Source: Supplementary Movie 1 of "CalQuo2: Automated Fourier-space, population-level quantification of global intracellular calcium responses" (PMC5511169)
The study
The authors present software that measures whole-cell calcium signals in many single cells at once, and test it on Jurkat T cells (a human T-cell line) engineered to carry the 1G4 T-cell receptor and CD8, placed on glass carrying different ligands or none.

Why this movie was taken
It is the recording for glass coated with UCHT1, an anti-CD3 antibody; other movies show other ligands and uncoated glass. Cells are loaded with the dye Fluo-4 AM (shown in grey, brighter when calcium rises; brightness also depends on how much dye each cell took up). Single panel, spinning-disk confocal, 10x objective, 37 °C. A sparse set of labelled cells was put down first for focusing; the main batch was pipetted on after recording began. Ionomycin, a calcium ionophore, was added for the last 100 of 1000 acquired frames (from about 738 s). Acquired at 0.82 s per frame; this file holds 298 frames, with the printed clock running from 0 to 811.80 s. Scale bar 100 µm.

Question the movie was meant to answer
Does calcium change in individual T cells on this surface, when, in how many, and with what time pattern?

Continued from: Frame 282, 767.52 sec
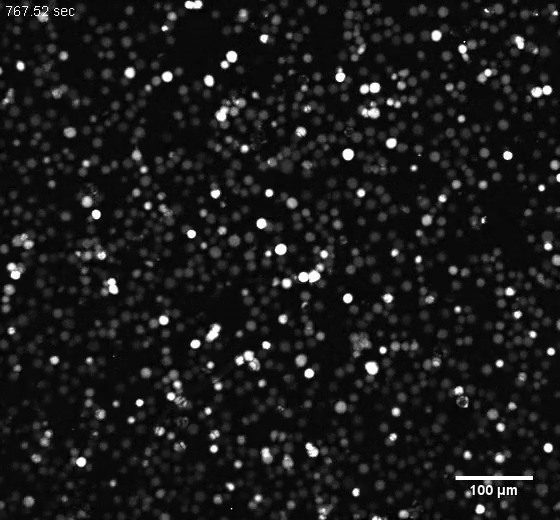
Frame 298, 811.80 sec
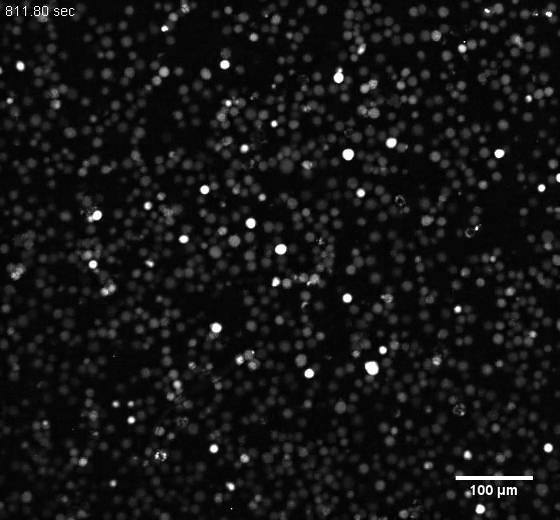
The T cells now hold most of the calcium signal gained with ionomycin, while the brightest minority loses much of it. The typical anchored cell is still about 2.6 times its earlier level at 812 s, down from about 2.9 at 775 s. That sustained rise fits an ionophore keeping calcium entering against the pumps. About nine anchored cells in ten at least doubled their signal, including most that never responded on UCHT1, so the dim majority could report calcium all along.

Among the brightest anchored cells the typical one loses about half of its gain. A touching central pair stays bright until about 790 s, then drops by 812 s. Staggered falls in stationary cells argue against drift or bleaching alone; ionomycin-driven dye leak or membrane damage is probable, with pumping after stores empty also possible. A few cells become grainy, hollow shells, which favours damage in those. Several loose bright cells drift on at roughly 0.3 µm/s without fading, and the constant bright cells persist.

For most cells the rise stays below their own peak on UCHT1, so it is not a calibrated maximum. The drug proves the dye works; the earlier staggered, mostly transient responses remain real calcium changes.

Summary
T cells landing on UCHT1 can have CD3 engaged without antigen. From other work, this drives Lck, ZAP-70 and PLCγ1, so IP3 empties the store and Orai1 admits calcium; Fluo-4 reports the net rise. The main batch arrived at about 21–25 s and had mostly settled, still dim, by 65–80 s. Cells then switched on individually, often within 3–9 s, most of them between about 80 and 140 s. At the height, near 160–167 s, about half of the tracked cells were at least three times above their later resting level. The first response lasted about a minute at half height. From about 170 s more cells left it than joined, leaving a mostly dim population by 402 s. Cells that never responded kept a steady level, so this fall is calcium, not bleaching. A minority fired again, often 80–170 s apart. By 762.6 s ionomycin raised calcium across the whole field: about nine in ten anchored cells at least doubled their signal and most kept the gain to 812 s, while loose cells were swept along.

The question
Largely answered. Calcium changes in most individual T cells here: among about 830 fixed cell sites, roughly 70% rose to three times their later resting level by 200 s and about 80% by 750 s. The pattern is one asynchronous peak and decay, with repeats in about a third or fewer after 300 s. The recording on uncoated glass shows what UCHT1 adds. There only about 37% reached that level by 200 s, first responses were shorter (about half a minute) and kept starting throughout, and about 73% had responded by 750 s. UCHT1 therefore makes the first response earlier, more concentrated and longer, rather than being the only cause of calcium transients. These fractions depend on the threshold, compare one recording of each, and use fixed sites, so crowding and unequal dye load limit them.

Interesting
1. Late, repeated transients are commoner without UCHT1: from 300 to 750 s about two thirds of cells on uncoated glass rise above twice rest, against one third here. Contact with bare glass may trigger cells, or UCHT1 may leave cells less excitable by then. Sure of the difference between these two recordings, unsure of its cause or generality; on another non-activating coating, anti-CD71, only about 5% of Jurkat cells showed calcium release patterns within 200 s (PMC3893272). Test with replicate dishes, a passivated surface and a CD3-deficient line.

2. About half a dozen very bright cells barely change from 123 to 812 s, while a similar one collapses at 470–490 s, leaving a fragment. They may be damaged, calcium-overloaded cells. Fairly sure they are not ordinary responders; damage is a guess. Test with propidium iodide, annexin V and a ratiometric or lower-affinity dye.

3. In about four fifths of cells the peak in the first minutes on UCHT1 exceeds the later ionomycin rise, and the brightest ionomycin cells then fade while some become hollow shells. A low local dose, dye leak or membrane damage could explain this. Sure of the measurement, unsure of the cause. Test with perfused ionomycin doses, vehicle alone and a viability dye.

